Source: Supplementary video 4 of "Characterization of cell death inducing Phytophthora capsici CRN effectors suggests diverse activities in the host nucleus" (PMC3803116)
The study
The authors express GFP-tagged effector proteins (CRNs) from the plant pathogen Phytophthora capsici in leaves of Nicotiana benthamiana, using Agrobacterium infiltration, and examine where the proteins go in living cells and what happens to the cells.

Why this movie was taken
It is the control for three matching movies of cells expressing GFP-CRN fusions. The leaf was infiltrated with Agrobacterium carrying the empty vector pB7WGF2 (final OD 0.05), which gives free GFP with no effector attached, and was filmed live 48 h later. Single panel: green is free GFP, grey is the transmitted light image, which the authors used to monitor cell viability. A faint blue signal is also visible; the caption does not say what it is. Confocal microscope, 40x water dipping lens, 4.6x zoom. 40 frames; the time between frames is not given and no clock is printed. Scale bar 20 µm.

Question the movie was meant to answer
In control leaf cells expressing free GFP, is there any movement inside the cells at the time of imaging, and what do the cells look like?

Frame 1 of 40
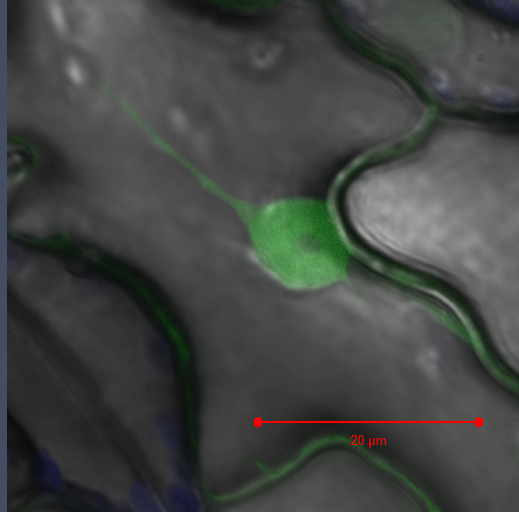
The central cell is a leaf epidermal pavement cell, interlocked with its neighbours along lobed walls. A large vacuole fills most of it, confining the cytoplasm to a thin layer under the wall and to strands that cross the vacuole. Free GFP is made in the cytosol and, at about 27 kDa, is small enough to diffuse through nuclear pores, so it marks both cytosol and nucleoplasm. Here it fills a nucleus about 9 µm across, lying against the wall where a neighbour's lobe bulges in; the dimmer spot inside is probably the nucleolus, whose dense contents leave less room for GFP. A tapering strand of cytosol runs from the nucleus across the vacuole, and thin GFP-lined cytoplasm follows the walls.

In healthy plant cells, myosins moving along actin drive streaming through such strands, carrying organelles. The control asks whether this continues after Agrobacterium infiltration and GFP expression without an effector.

The cell looks intact: its nucleus keeps a sharp edge, GFP stays out of the vacuole, and the cytoplasm has not visibly pulled away from the wall. Small bodies in the cell may be organelles, and the faint unlabelled signal in neighbouring cells is possibly chloroplast autofluorescence. One frame cannot show whether anything is moving.

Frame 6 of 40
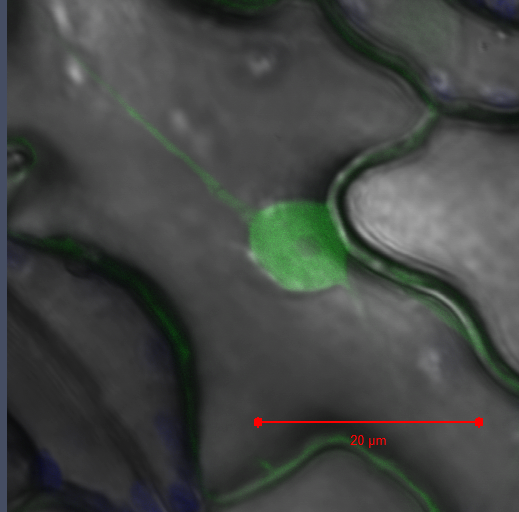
The cytoplasm of this control cell is being remodelled. The strand across the vacuole changes width and path while the walls stay put, so the movement is inside the cell and not drift. Its broad base at the nucleus has thinned, leaving the nucleus rounder on that side, while GFP-filled cytosol has become easier to see farther out. Local thickenings differ from frame to frame, and one now encloses a small GFP-poor gap, possibly an organelle that excludes free GFP. On the nucleus's far side, a fine cytosolic extension has lengthened.

This fits actin-myosin streaming, which drags cytosol along with organelles and reshapes strands, but a strand slipping through the focal plane could also contribute. Because GFP diffuses fast, its signal shows the cytosol's shape better than its flow direction, and without a frame interval no speed can be given. The nucleus shifts only slightly and keeps its sharp edge and nucleolus, consistent with a living cell.

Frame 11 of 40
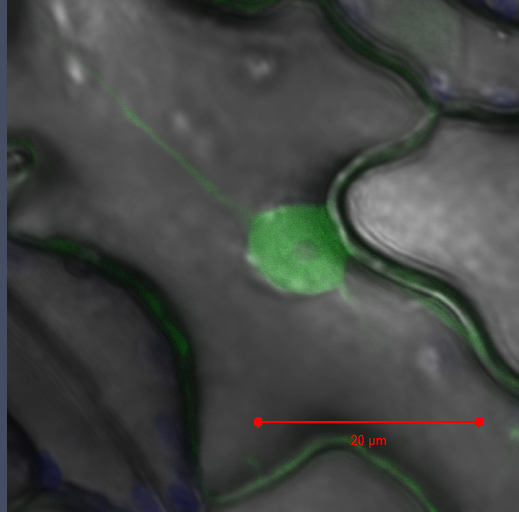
The control cell keeps rearranging its cytosol, and one movement now has a consistent direction. A small GFP-filled projection of the cortical cytoplasm, opposite the nucleus, slides about 1.3 µm along the wall while the wall stays still. Its steady advance fits transport along cortical actin, probably by myosin, better than a focus change would, although a strand sweeping sideways could look similar.

The strand across the vacuole briefly forks near the nucleus, then narrows and fades there, leaving a thicker stretch farther out. On the nucleus's other side, the fine extension becomes shorter and more hooked, so the lengthening seen earlier was not sustained. The nucleus and its probable nucleolus shift together by about 0.3 µm, perhaps through changing pull from the actin strands, though tilt out of focus is possible.

Several of the small bodies seen in transmitted light barely move, so this is local remodelling rather than fast streaming everywhere. GFP still stays out of the vacuole, consistent with an intact tonoplast.

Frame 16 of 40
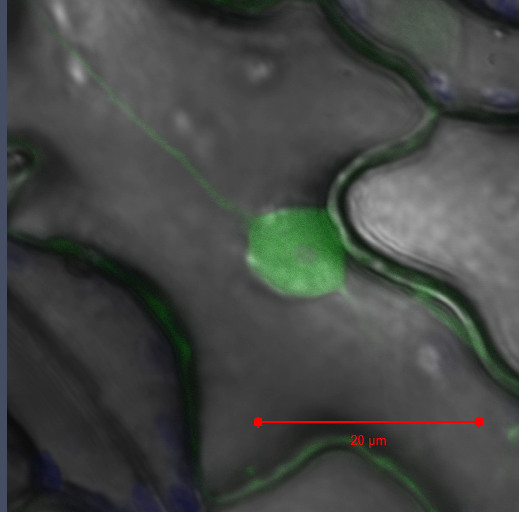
The control cell keeps reshaping its cytosol, both in the strand across the vacuole and in the cortex. Beside the neighbour's lobe, GFP-filled cytosol gathers into a brighter knot at the part of the cortical wedge nearer the nucleus, and separate GFP-poor slits give way to one oval gap that drifts about 0.8 µm toward the nucleus. The gap could be an organelle that excludes GFP or a pocket of vacuole between sheets of cytosol.

The strand's thicker outer stretch evens out. Near the nucleus its GFP dims further, then partly returns, while the outer end becomes easier to trace. Cytosol redistributing along the strand, probably driven by myosin on actin, could explain this, as could the strand settling back into the focal plane.

On the nucleus's other side, the fine extension has straightened. The projection that had slid along the opposite wall makes little further headway and now sits closer to the cortex, so its directed movement did not continue at that pace.

The nucleus shifts only about 0.3 µm, and most small bodies stay nearly in place. Movement persists but remains local and modest, in a cell that still looks intact.

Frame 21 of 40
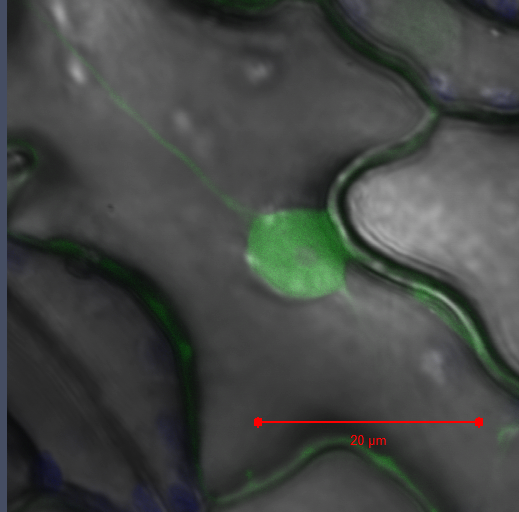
The control cell still moves its cytosol in several places at once, so the activity is not confined to the strand across the vacuole. Farther along the cortex, past the neighbour's lobe, a small GFP-filled patch grows over successive frames into a hooked profile reaching roughly 1 µm farther into the cell. It may be cytosol wrapping an organelle or a strand being pulled inward, although one rising into focus would look similar.

GFP-filled cytosol also thickens locally along the wall facing the nucleus and in the wedge beside the lobe. The vacuolar strand persists, its attachment shifting about 0.5 µm along the nuclear edge. One small body near the wedge creeps about 0.6 µm away from the nucleus, while others hardly move. Such uneven motion fits local actin-myosin pulling better than whole-cell drift.

The nucleus and probable nucleolus stay almost in place, and GFP remains excluded from the vacuole, consistent with a living, intact cell.

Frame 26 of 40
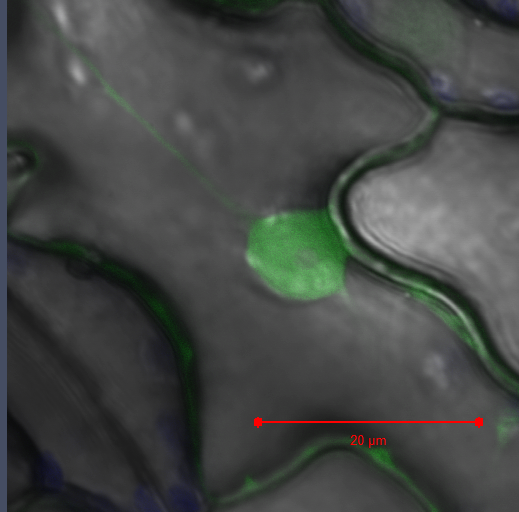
The control cell is still redistributing its cytosol, mostly along the cortex. Opposite the nucleus, the small projection that had looked like a knob on a thin stalk spreads into a broad-based wedge, and a thickening farther along the same wall draws up into a peak. Peaked, tent-like profiles are what cytosol forms where a strand pulls on it or an organelle lifts the tonoplast, so local actin-myosin tension is a likely cause. The hooked profile past the neighbour's lobe fills in and lengthens, which supports a growing pocket of cytosol, although a change of focus is still possible.

Beside the lobe, the cortical wedge keeps its bright knot of cytosol, regains some GFP at its end nearer the nucleus, and reopens the GFP-poor gap behind the knot. A small bright granule, perhaps an organelle, appears at that nucleus-facing end only in the latest frame. The vacuolar strand again fades near the nucleus while its outer part brightens, and the fine nuclear extension shortens, so both keep fluctuating. A tiny dark body becomes visible on the strand but barely moves yet. The nucleus hardly shifts and GFP remains out of the vacuole: the cell is intact and modestly active.

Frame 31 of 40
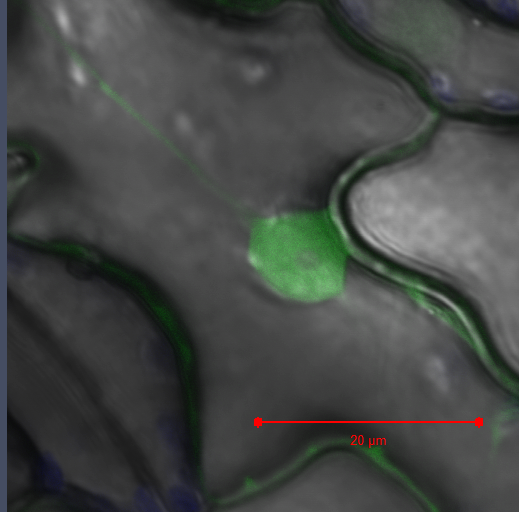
The control cell now moves a small organelle along the vacuolar strand. A tiny dark body there creeps only about 0.3 µm over two frames, then apparently travels about 6 µm toward the nucleus in the next two and is lost. The slow-then-fast course is typical of actin-based organelle movement in plants, although the fainter last position could be a second body. The strand keeps its path while its brightness fluctuates.

Beside the neighbour's lobe, cytosol keeps returning to the wedge's end nearer the nucleus, while the GFP-poor gap behind it deepens and the vacuole-facing edge dents inward. A bright granule now sits inside the wedge, about 2.7 µm farther from the nucleus than the one seen before. It could be the same organelle carried along cortical actin, but it cannot be followed continuously, so a second body entering focus is equally possible.

Past the lobe, the filled-in pocket opens into a fainter, branched profile whose tail fluctuates and ends almost 1 µm farther along. This looks more like cytosol drawn into thin strands or sheets than a steadily growing pocket, though focus may contribute. Opposite the nucleus, the taller cortical peak swells, then partly subsides, as if local tension had eased.

The fine nuclear extension has almost gone. The nucleus barely moves and the tonoplast still excludes GFP, so the cell remains intact.

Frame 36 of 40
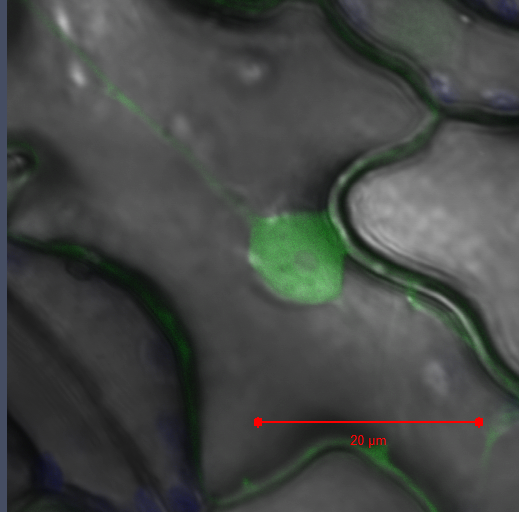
The control cell now shows its clearest organelle traffic yet. A dark body about 1 µm wide enters at the outer end of the vacuolar strand and appears in four successive frames at positions ever closer to the nucleus, with steps of about 6, 5 and 4 µm. Positions this regular make one organelle, travelling about 15 µm, the likely reading. Myosin could carry it along the strand's actin. It could also be swept along by flow, because in N. benthamiana even inert bodies are carried with the streaming that myosins drive (PMC4591342). The strand near the nucleus stays thin and faint in GFP meanwhile, so the body moves before any refilling of the strand's base.

Beside the lobe, the bright granule moves about 2 µm back toward the nucleus, mostly in one early step, then slows. This reversal makes the single-organelle explanation for its earlier positions more plausible. The wedge thins around it, leaving a clear GFP-poor gap against the wall. Past the lobe, the branched profile becomes a curved strand. Opposite the nucleus, the taller cortical peak grows again.

The nucleus stays nearly in place, and the cell looks intact.

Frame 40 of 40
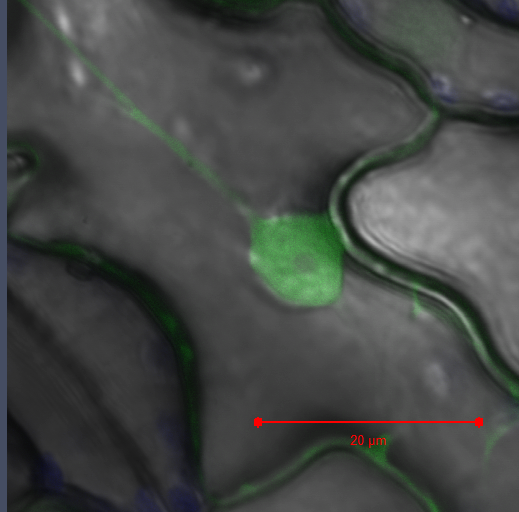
The control cell ends the movie still moving organelles and reshaping its cytosol. Along the vacuolar strand, the dark body continues toward the nucleus for about 4 µm in two frames, the second step longer. After that, a smaller dark body lies on the strand about 1 µm farther back and edges nucleusward, either the same organelle settling onto the strand or another one. Repeated movement in one direction supports transport driven by myosin, directly or through flow. GFP then fills the strand, first in its outer part and then toward the nucleus, where the signal roughly triples. This order fits cytosol arriving with the traffic, though a strand tilting into focus could look similar.

Beside the lobe, the bright granule slips farther toward the nucleus and is lost. The cortical wedge's thick end narrows within about two frames to a slender bar of cytosol. The bar runs about 3 µm from the wall to the wedge's vacuole-facing edge, protrudes up to about 1 µm beyond it, and closes off the GFP-poor gap. It looks like cytosol stretched thin and pulled inward. Opposite the nucleus, one cortical peak flattens while its neighbour stays raised.

The nucleus hardly moves and the tonoplast still excludes GFP. With free GFP alone, this cell remains intact and shows local, intermittent cytoplasmic movement; its rate cannot be calculated.

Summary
The leaf epidermal cell keeps its cytosol in a thin layer under the wall and in strands crossing a large vacuole. Free GFP fills this cytosol and, by diffusing through nuclear pores, the nucleus; its dimmer spot is probably the nucleolus. No frame interval is given, so times are frame numbers.

By frame 6 the vacuolar strand was changing width and path. Near the nucleus its GFP then fluctuated and faded overall until about frame 36, before the strand filled, outer part first, over frames 37–40. By frame 11 a cortical projection had slid about 1.3 µm along the wall. From frames 11 to 40 cortical cytosol gathered into a knot, pockets and peaks, and finally a slender bar about 3 µm long. Small dark bodies travelled along the strand toward the nucleus, one over probably 6 µm (frames 26–30) and a larger one over almost 20 µm (frames 33–38). Actin and myosin probably drive this, as in other plant cells, but neither was labelled.

The nucleus's small shifts add up to about 1.4 µm. The walls stayed put and the tonoplast kept excluding GFP.

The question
Yes, there is movement inside this control cell. Frames 6–11 show strand remodelling and cortical sliding, frames 11–31 show cortical cytosol changing shape, and frames 26–40 show the probable organelle traffic and refilling of the strand. Fixed walls rule out whole-field drift, although focus changes may explain some brightness differences.

The cell looks alive throughout: it has a sharp-edged nucleus, a GFP-free vacuole, and no visible withdrawal of cytoplasm from the wall. Movement is local and intermittent: most small bodies barely move while a few travel far. In N. benthamiana, organelle speeds average about 1 µm/s, with many particles nearly immotile (PMC4591342), but without a frame interval this cell cannot be compared with that figure.

The movie answers clearly that movement exists, but only partly overall. It gives no rate, follows essentially one cell, includes no viability dye, and cannot by itself show how effectors change this behaviour.

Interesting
1. The nucleus and nucleolus creep 1.4–1.8 µm along the neighbour's lobe from frames 1 to 40, more than half of it by frame 17, and the nucleus becomes more angular. A faint GFP-poor spot inside keeps its place relative to the nucleolus, so the nucleus moves largely as one unit. Myosin could be pulling it, or a wider region of cytoplasm could be creeping. The shift is fairly certain, its cause is not. Timed z-stacks with an actin marker, with and without latrunculin B, would test this.

2. Cortical cytosol forms peaks opposite the nucleus (frames 26–40), and the wedge beside the lobe thins to a slender bar enclosing a GFP-poor gap (frames 33–40). These may be early transvacuolar strands pulled out by actin bundles, and the gap may be an organelle or a pocket of vacuole. Confidence is moderate, since strands could enter focus. Tonoplast and actin markers imaged in 3D would tell.

3. The larger dark body covers almost 20 µm toward the nucleus in five frames (33–38), in steps of about 1 to 6 µm, and the strand fills with GFP in the same direction just behind it. It may be an organelle carried by myosin or swept along by the flow. Confidence is moderate to high that one body moves, and low about its identity. Faster imaging with mitochondrial, peroxisomal or Golgi markers, plus myosin inhibition, would test it.

